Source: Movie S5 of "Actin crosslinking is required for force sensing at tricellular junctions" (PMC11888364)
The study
The authors ask how the actin cytoskeleton at junctions where three or more cells meet responds to mechanical force in the Drosophila embryonic epithelium, focusing on the actin crosslinker Fimbrin.

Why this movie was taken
It follows cell rearrangement during axis elongation (live stage 7-8 embryos) when Fimbrin is altered. Top: control embryo (Gal4 only). Bottom: embryo with maternally expressed Fimbrin-K588R, a variant modelled on a yeast gain-of-function mutation and predicted to bind actin more strongly. Both express beta-catenin-GFP (greyscale), which marks cell junctions. In a T1 process, a vertical edge shrinks until four cells meet at a vertex, which resolves when a new contact forms. Cells in T1 processes are overlaid with colour giving vertex duration, from 0.25 min (dark) to 7.0 min (pale yellow). Anterior left, ventral down. Each panel is 104 x 56 µm. Frames are 0.25 min apart; the printed clock runs from 0.00 to 24.75 min.

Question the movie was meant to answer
Does expressing Fimbrin-K588R change how cells rearrange during axis elongation, and does vertex duration differ between the two embryos?

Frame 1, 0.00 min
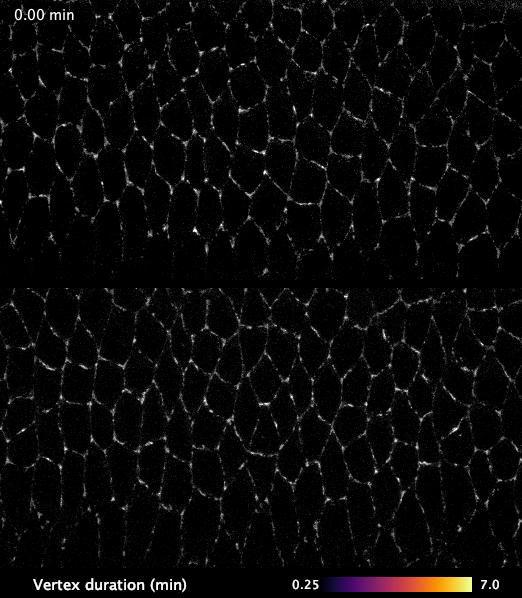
The germband epithelium is a single sheet of cells held together by adherens junctions, where E-cadherin and the β-catenin bound to its tail couple neighbouring cells to cortical actomyosin. In other studies of this tissue, myosin II enriched on vertical edges, those between anterior and posterior neighbours, shortens them until four or more cells share a vertex. A new contact then grows along the head-to-tail axis, and many such exchanges narrow and lengthen the embryo. Vertices must carry this tension without tearing, yet remodel quickly enough to let cells part. Fimbrin bundles actin filaments, so a variant predicted to bind actin more tightly could strengthen the vertex network, or make it harder to reorganise; vertex duration tests how readily it resolves.

At 0.00 min both epithelia are intact and close to the start of rearrangement: no cells yet carry the T1 overlay. β-catenin outlines a continuous network, patchy along edges and often brightest where cells meet. Many cells are taller dorsoventrally than they are wide, especially ventrally, probably because mesoderm invagination has recently pulled on them. Fimbrin-K588R cells still form a coherent sheet much like the control, so the variant has not grossly disrupted adhesion; its effect on rearrangement cannot be judged yet.

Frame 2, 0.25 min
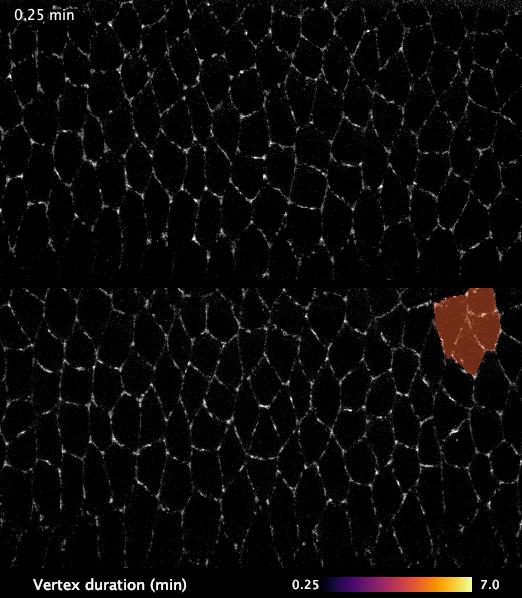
The first T1 process marked is in the Fimbrin-K588R epithelium, where four cells near the dorsal posterior edge of the view now meet at a vertex. A wedge-shaped ventral cell reaches up to its dorsal neighbour, between an anterior and a posterior cell. The edge separating those two was already almost gone at 0.00 min, so only the last step of contraction falls in this interval. Myosin-driven tension probably closed that edge, bringing together the dorsal and ventral cells that could form the new contact.

The overlay already shows a mid-to-high duration only 0.25 min into the movie, so it probably gives the vertex's eventual total lifetime, perhaps several minutes, not time elapsed. Such persistence would fit a crosslinked actin network that is slow to reorganise, but vertices vary and this is a single event. No control cells are marked yet, and cell outlines elsewhere barely changed in either embryo.

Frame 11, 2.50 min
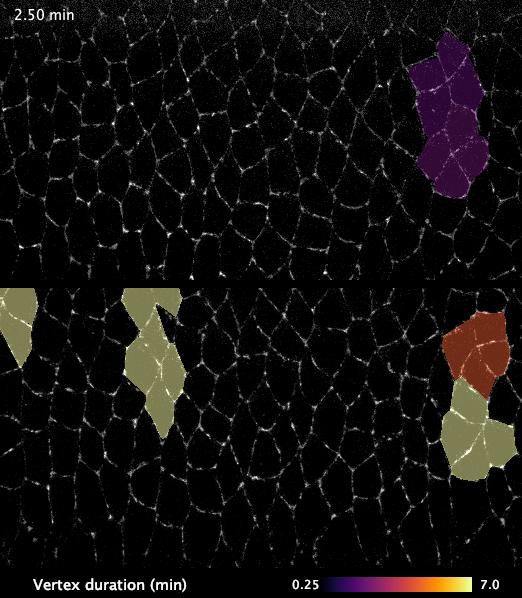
Cells in both embryos are now converging on shared vertices, but the vertices differ in how long they last. Two neighbouring control T1 processes, marked from 0.50 and 1.75 min near the posterior dorsal side, are rated about 2 min. In the Fimbrin-K588R epithelium, further T1 groups join at 0.75 and 1.75 min, with more at the dorsal edge by 2.50 min, all at the very top of the scale, so they may last 7 min or longer. Each takes its full value when first marked, which supports reading the overlay as eventual lifetime.

Fimbrin-K588R cells therefore still bring four cells together; the delay seems to come afterwards. Over-stabilised actin could hinder junction remodelling there, though weaker pulling by the anterior and posterior cells, whose contractions drive new contacts in normal embryos (PMC4775222), could also delay resolution.

Both sheets also narrow dorsoventrally and slide ventrally, by about 10 µm in the control and under 5 µm in the variant, probably still drawn toward the invaginating mesoderm. The embryos may therefore differ slightly in stage or viewing position, so the contrast is only suggestive.

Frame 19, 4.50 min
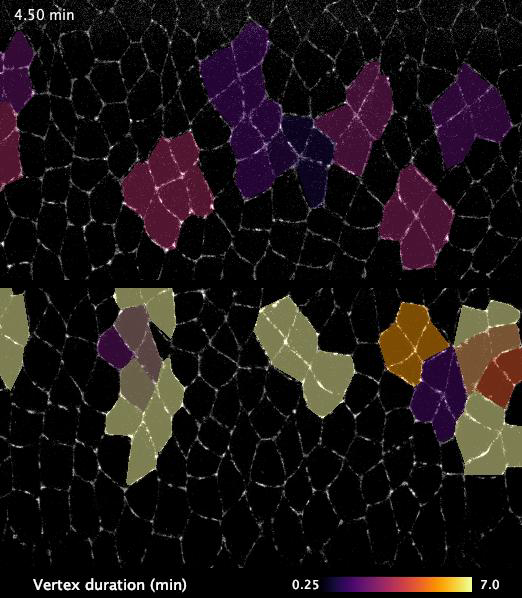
Both epithelia are now rearranging in many places, so the difference lies less in whether cells reach shared vertices than in how long those vertices hold. From 3.00 to 4.50 min, control cells enter T1 processes across the tissue, all in the lower half of the duration scale. One of the two earlier posterior groups has already lost its overlay by 4.25 min. Another ventral control group still meets at a compact four-cell vertex 1 min after being marked, so control junctions also pause.

About half of the new Fimbrin-K588R groups, including two mid-dorsal ones at 4.50 min, are at the top of the scale and another is rated about 5 min, but groups marked at 3.00 and 4.25 min are rated under 2 min. The variant therefore does not lock every vertex. In the more anterior mid-dorsal group, four cells already met at a compact point by about 2.50 min, so a vertex can form well before it is marked. Local actin crosslinking, myosin pull or neighbour geometry probably decides which ones stall.

The briefest control group, rated under about a minute, stays overlaid for at least 1.25 min, so the overlay marks more of the T1 process than the vertex stage alone.

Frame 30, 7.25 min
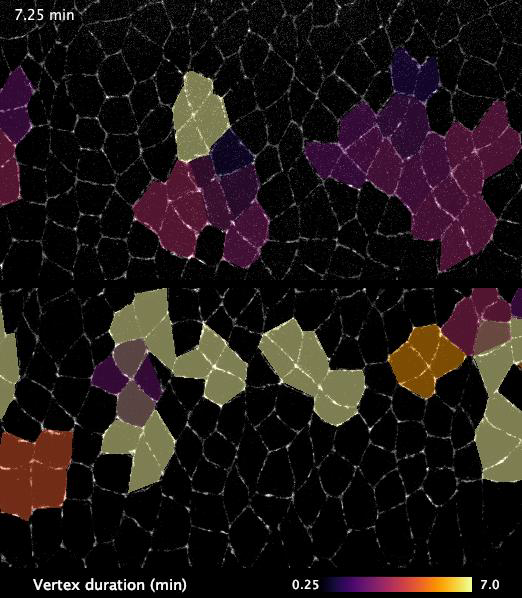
Resolution and stalling now occur side by side. Most of the central short-lived control groups lose their overlay by 6.25 min and the rest by 7.25 min, while new short-duration groups form centrally and posteriorly. However, one dorsal control group marked from 6.50 min is at the top of the scale, so normal junctions can also stall.

Fimbrin-K588R cells keep most of their long-lived groups, which now make up about 60% of the marked cell area against 8% in the control. The mid-dorsal pair stays marked, and a group added by 5.50 min still meets at a compact four-cell vertex at 7.25 min. Stabilised actin could be resisting the junction reorganisation needed for a new contact. Some groups do drop out: an overlapping long-lived anterior one by 7.25 min and a short-lived posterior dorsal one by 6.25 min, so the block is probably delayed rather than absolute.

The control tissue also lengthens faster, by about 9% along the head-to-tail axis over this interval against 6% in the variant. Faster exchange could produce that, though differences in region or stage could contribute.

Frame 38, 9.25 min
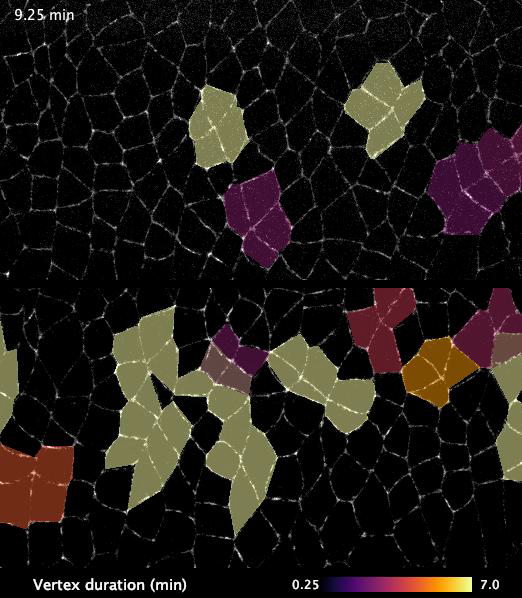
Fimbrin-K588R cells keep accumulating unresolved vertices while most control groups drop out of the overlay. In the control, several short-lived groups are lost by 8.25 min and a longer central one, rated about 3 min, by 9.25 min. The cells of that central group still meet almost at a point, so growth of a visible new contact lags behind the end of marking. The dorsal long-lived group persists, and a second at the top of the scale appears posteriorly by 9.00 min, so control stalling is uncommon but not a one-off.

In the variant, the mid-dorsal pair still meets at compact vertices nearly 5 min after being marked. New long-lived groups form anteriorly by 9.00 min and more ventrally by 9.25 min, so contraction still delivers cells to vertices.

Individual variant cells take part in both short- and long-lived vertices. The short-lived anterior group clears by 8.00 min although the long-lived groups sharing its cells remain, and another shares two cells with a long-lived group from 7.50 min. Delay therefore seems to be set at each vertex rather than cell-wide, probably by local actin organisation and tension. Linked stalls might also constrain one another, but that remains a guess.

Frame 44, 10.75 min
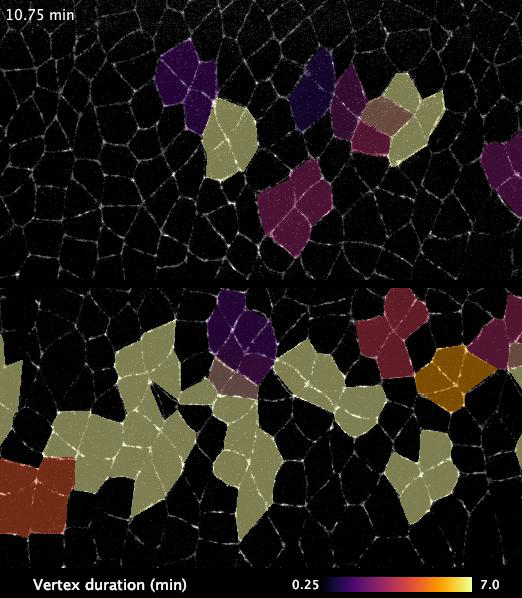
Fimbrin-K588R cells continue to gather at long-lived vertices, while control cells keep exchanging neighbours. In the variant, a long-lived posterior ventral group joins at 10.00 min, at a vertex already compact about a minute earlier, and another joins anteriorly at 10.75 min, linking two marked groups. The mid-dorsal pair still meets at compact, β-catenin-bright vertices 6.25 min after being marked, consistent with junctional actin that is slow to reorganise. A short-lived dorsal group also appears, so fast vertices still form.

In the control, the central cells whose overlay ended by 9.25 min now begin to be parted by a short head-to-tail contact, direct evidence of a vertex resolving. Another central short-lived group clears by 10.00 min, and most new groups are short-lived. The two long-lived vertices persist. One cell in the posterior group also joins a briefer vertex, so vertex-by-vertex variation is normal too.

Since the start, the control tissue has lengthened by about 31% (summed strain) and the variant by 23%, with the control still somewhat ahead in this interval. Cells in both have shortened dorsoventrally to a similar degree, so rounding alone does not explain the control's lead.

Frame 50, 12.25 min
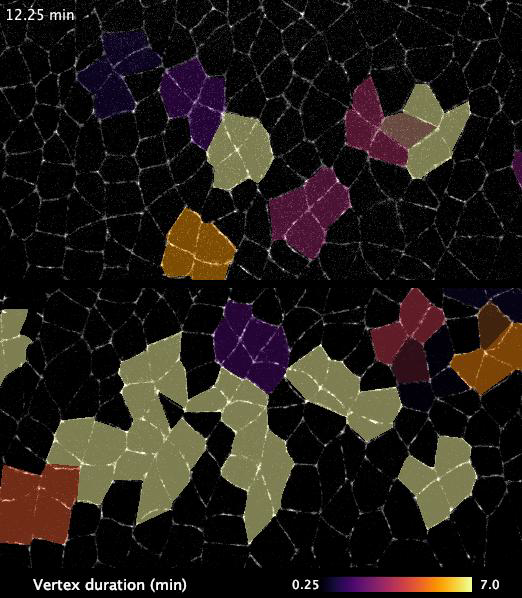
Fimbrin-K588R cells now show most clearly that their junctions can still remodel, because vertices rated to let go almost at once form beside vertices that hold. Two of the briefest groups form in the posterior dorsal region by 11.00 and 11.25 min. The second shares cells with a longer-lived group nearby. A group rated about 5 to 6 min drops out by 11.50 min, another of similar rating forms farther posteriorly by 12.00 min, and one short-lived dorsal group clears by 11.75 min.

Most stalled groups persist: the mid-dorsal pair remains marked 7.75 min after first appearing, and the posterior ventral cells still meet at a compact, β-catenin-bright vertex. Fimbrin-K588R may therefore raise the chance of stalling, perhaps where tension and bundled actin are both high, rather than disabling the machinery.

In the control, the new contact between the central cells reaches nearly 2 µm by 12.00 min, completing an exchange. A near-minimal-duration dorsal group forms by 11.75 min. Both long-lived groups remain, and a ventral one rated about 5 to 6 min joins at 12.25 min, as a brief dorsal group clears and frees a cell that stays in a second T1 process.

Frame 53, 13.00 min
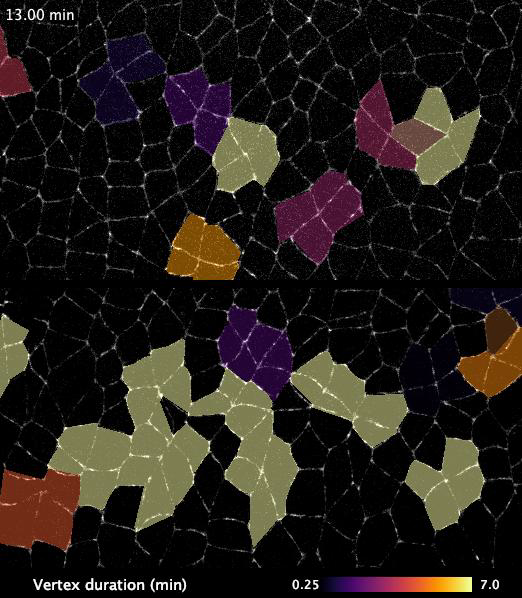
Fimbrin-K588R cells show little junctional progress over these 45 s, although one group leaves the overlay. The dorsal posterior group rated about 4 min is unmarked by 12.75 min, but its edges still converge close to one point, so a completed exchange is not established; the cell it shared with a near-minimal-duration group stays in that second T1. The long-lived groups keep the same partners, including the posterior ventral cells, still joined at a compact, β-catenin-bright vertex. Slow actin turnover there could hinder separation, although β-catenin does not report actin directly.

That near-minimal group remains marked 1.75 min after appearing, confirming that overlay time exceeds vertex lifetime. Better evidence of stalling comes from the junctions themselves: at the anterior vertex of the mid-dorsal pair, four cells have met at a compact point since about 2.50 min, more than 10 min.

Control rearrangements barely advance either: the central ventral cells still meet at one vertex, and a moderate-duration group enters anteriorly at 13.00 min. The group missing posteriorly by 12.75 min was carried out of view by tissue flow, so its loss does not show resolution.

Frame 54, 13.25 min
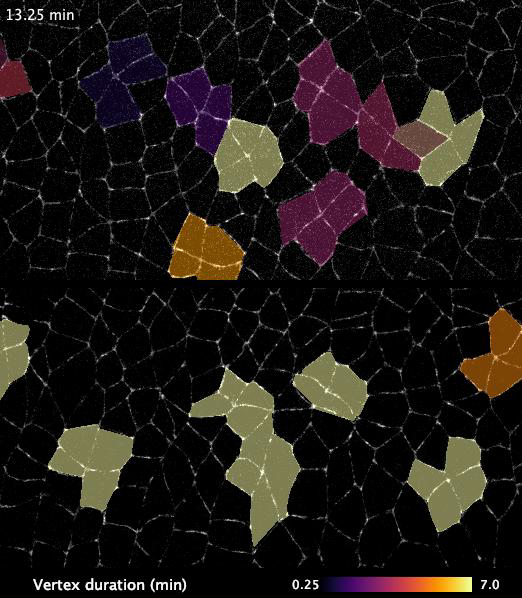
Fimbrin-K588R cells almost certainly did not resolve a whole set of stalled vertices in this 15 s. Much of the anterior long-lived cluster, the anterior ventral group, one of two adjoining mid-dorsal groups and the short-lived dorsal groups all lose their overlay together, yet the junctions beneath hardly move. In the anterior cluster, β-catenin traces nearly the same edges and meeting points as at 13.00 min. A synchronous release of tension should displace vertices or visibly lengthen contacts, so the drop more likely reflects how T1 processes were tracked or displayed. Overlay loss alone is therefore weak evidence of a completed exchange. Other long-lived groups, including the posterior ventral one, still meet compactly.

Control cells keep entering rearrangement: a dorsal group of moderate duration now meets at a compact vertex beside an existing T1, after only a small junctional change. Its rating, roughly 2 to 3 min, fits the usual faster control turnover.

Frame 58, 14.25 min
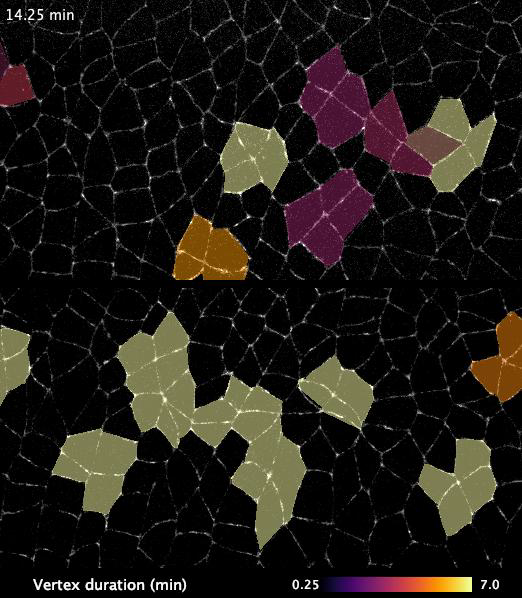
Fimbrin-K588R cells are again accumulating vertices that hold, while brief control groups drop out. In the variant's anterior dorsal region, a group at the top of the scale is marked at 13.75 min. By 14.25 min a second joins just ventral to it, sharing cells and taking in another cell beside the central long-lived groups, so the stalled regions now connect. The ventral vertex of this pair was already compact and β-catenin-bright at 13.25 min and barely moved before being marked. Overlay onset may therefore lag convergence, or mark a final contraction too small to see here. That strengthens the view that the mass overlay loss at 13.25 min was not a release of tension. Clustered stalls could mean slow actin turnover at adjoining vertices, or neighbours blocking one another's movement.

In the control, one short-lived dorsal group clears by 13.50 min and the near-minimal one by 14.25 min, though the longer-lived central and posterior vertices persist.

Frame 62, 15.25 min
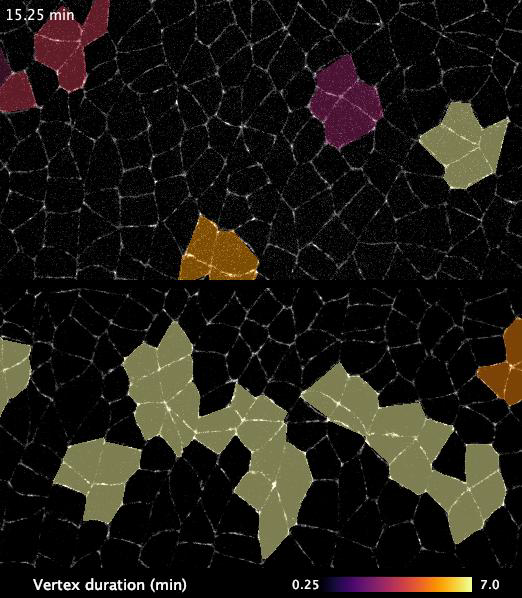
Control groups are leaving the overlay, including one slow one, while Fimbrin-K588R cells add another vertex rated to hold. In the control, a moderate-duration dorsal group drops out by 14.75 min, the short-lived central ventral group by 15.00 min, and one of the two groups at the top of the scale by 15.25 min. A long-paused wild-type vertex can therefore probably still finish. However, the central ventral cells still meet almost at a point after their overlay goes, with no clear new contact, so I infer resolution from the tracking more than I see it. A moderate-duration anterior dorsal group enters at 15.25 min.

In the variant, a new long-lived group marked at 14.75 min bridges the mid-dorsal and posterior ventral stalled groups, and no marked group clears. Slowly reorganising actin at adjoining vertices could produce this chain. Alternatively, unresolved cells may restrict their neighbours' movement. Some progress is visible elsewhere: at the dorsal posterior vertex unmarked since 12.75 min, the edges now appear to end at two close points, perhaps the start of a new contact.

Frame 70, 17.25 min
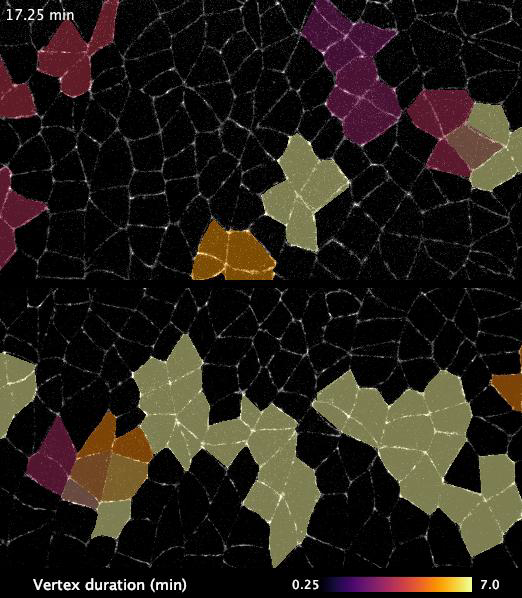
Cells in both embryos gather at more shared vertices, and no marked group well inside the view clears. In the control, a central group marked by 15.50 min is at the top of the scale and still meets at a compact vertex at 17.25 min, so normal junctions also stall. Other new control groups are briefer: one shares a cell with the long-lived posterior group, another joins dorsally by 17.00 min.

Fimbrin-K588R cells keep their long-lived vertices. A further one forms in the posterior dorsal cluster by 17.00 min, while anterior ventral cells join vertices rated roughly 3 and 5 min alongside one at the top of the scale. That again favours local control of duration, probably by actin organisation and tension at each vertex. Brief vertices can finish: the dorsal cells rated under 2 min, unmarked since 13.25 min, are now parted by a new contact of roughly 1 µm.

The control tissue lengthens by nearly 5% along the head-to-tail axis here, but the variant by only about 1%, so elongation of the variant has slowed sharply. Fewer completed exchanges could explain this, though stage and regional differences remain possible.

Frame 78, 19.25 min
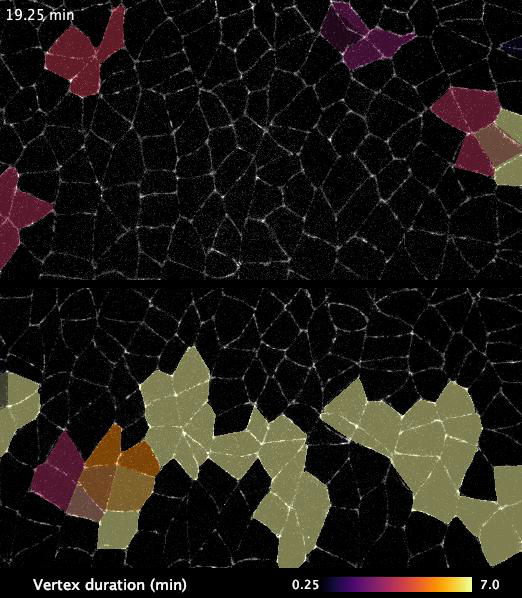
Control groups clear while Fimbrin-K588R cells hold theirs. In the control, the more ventral of the paired short-lived dorsal groups clears by 18.00 min, the central group at the top of the scale by 18.50 min and the ventral 5 to 6 min group by 19.25 min; an anterior-edge group lost by 18.25 min lies at the border, so it is less informative. A very brief group enters posteriorly by 17.50 min and another dorsally by 18.50 min. The central group's cells still meet at a point as the overlay ends and only begin to split by about 19.25 min.

That central group carried the overlay for only about 3 min, so marking can also be shorter than vertex lifetime; the vertex probably formed before it was marked.

In the variant, no interior group clears, and β-catenin still converges at compact vertices, consistent with slow junctional actin turnover; the posterior-edge group is carried out of view. A near-minimal vertex forms beside the stalled anterior-edge one. The control lengthens by about 4% along the head-to-tail axis and the variant by 1%, supporting slower elongation.

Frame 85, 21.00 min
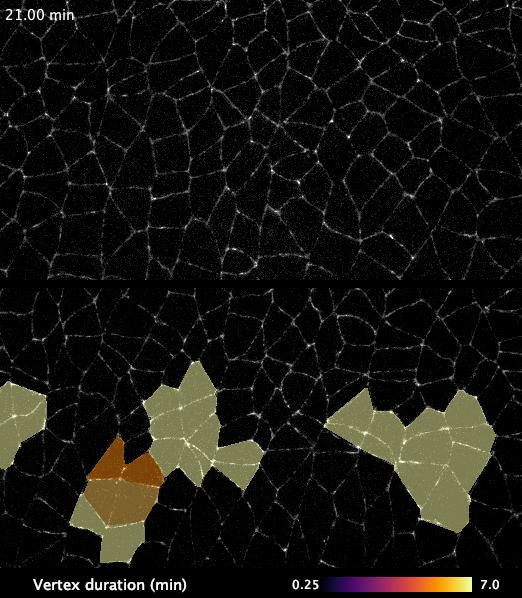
Control cells have now cleared every marked T1 process, whereas Fimbrin-K588R cells hold many of theirs while releasing some. The clearest resolution is in the control: the central cells unmarked since 18.50 min are driven apart as their dorsal and ventral neighbours form a new head-to-tail contact, about 2 µm long by 21.00 min. Even a long-paused normal vertex therefore finishes. Also in the control, the moderate-duration anterior dorsal group drops out by 20.50 min, the anterior-edge group by 20.75 min and the overlapping brief dorsal groups one after the other, the last by 21.00 min. The posterior groups reach the edge of view, so their loss need not be resolution.

In the variant, a long-lived central group well inside the view clears by 20.00 min and the anterior ventral group of about 3 min by 20.50 min, so even slow vertices can probably let go. The central ventral and posterior-edge groups vanish by 21.00 min near the border and are less informative. The anterior and posterior dorsal clusters persist at compact, β-catenin-bright vertices, consistent with slow actin reorganisation. Neither embryo gains a group, yet the control lengthens by about 4% and the variant by only 1%.

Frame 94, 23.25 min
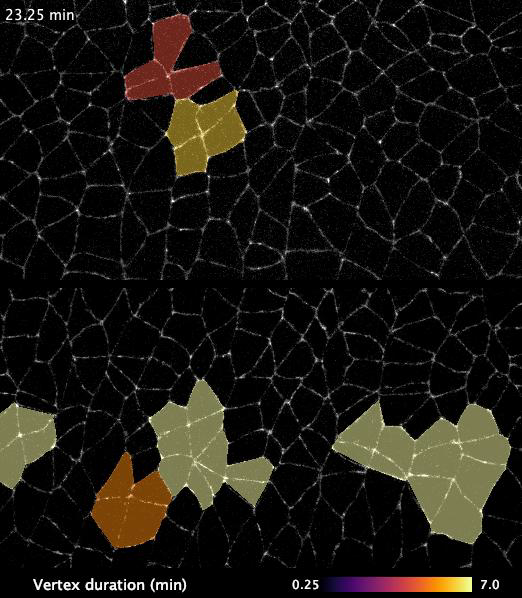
Control cells are still converging on shared vertices, so the cleared overlay at 21.00 min was a lull. A dorsal group rated roughly 4 min is marked by 21.75 min and a neighbouring one, rated about 6 min, by 23.00 min; its four cells meet at a compact, β-catenin-bright vertex. Both ratings exceed the time left in the movie, so these vertices probably formed before they were marked, or were tracked past the movie's end. The first supports the former: its edges already converged on one bright point before 21.75 min.

Fimbrin-K588R cells gain no group and keep the anterior and posterior dorsal clusters almost unchanged in partners and meeting points, consistent with junctional actin that reorganises slowly. A long-lived anterior ventral group is lost by 22.50 min as the sheet drifts toward the ventral border, so this need not be resolution. The group of intermediate duration sharing two of its cells persists, still joined at a compact vertex. The control tissue lengthens by nearly 5% over this interval while the variant barely lengthens at all.

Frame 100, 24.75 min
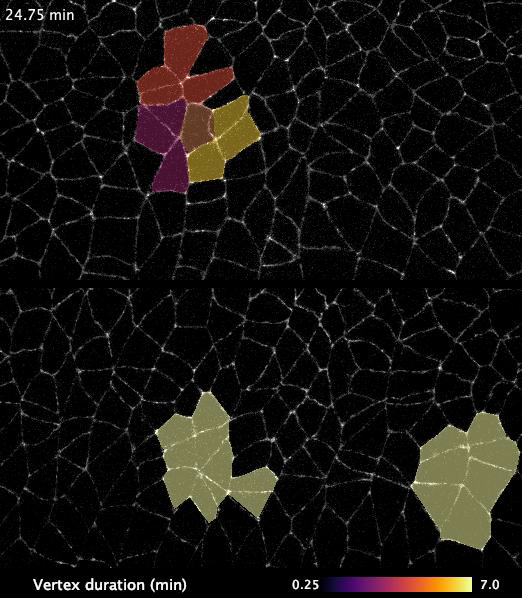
Control cells keep starting exchanges to the end. A group rated nearly 3 min is marked by 23.75 min, linking the two existing dorsal groups and sharing a cell with the 6 min one, so fast and slow vertices coexist on one normal cell too.

Fimbrin-K588R cells lose marked groups but gain none: the intermediate anterior ventral group by 23.50 min, the anterior arm of the posterior cluster by 24.25 min and the anterior-edge group by 24.75 min. None shows a clear new contact, and edges in the posterior arm still converge near one point, so resolution is not established. In the remaining anterior cluster, several edges still radiate from a β-catenin-bright vertex.

Across the movie, Fimbrin-K588R permits convergence but biases vertices toward long durations, consistent with over-stabilised junctional actin slowing new-contact formation. The tissue lengthened roughly 1.9-fold in the control but 1.4-fold in the variant, whose elongation nearly stopped after about 17 min, although cells rounded up similarly in both; fewer or slower exchanges would explain that. The mechanism is inferred, since actin and tension are not imaged, and this is one embryo per condition.

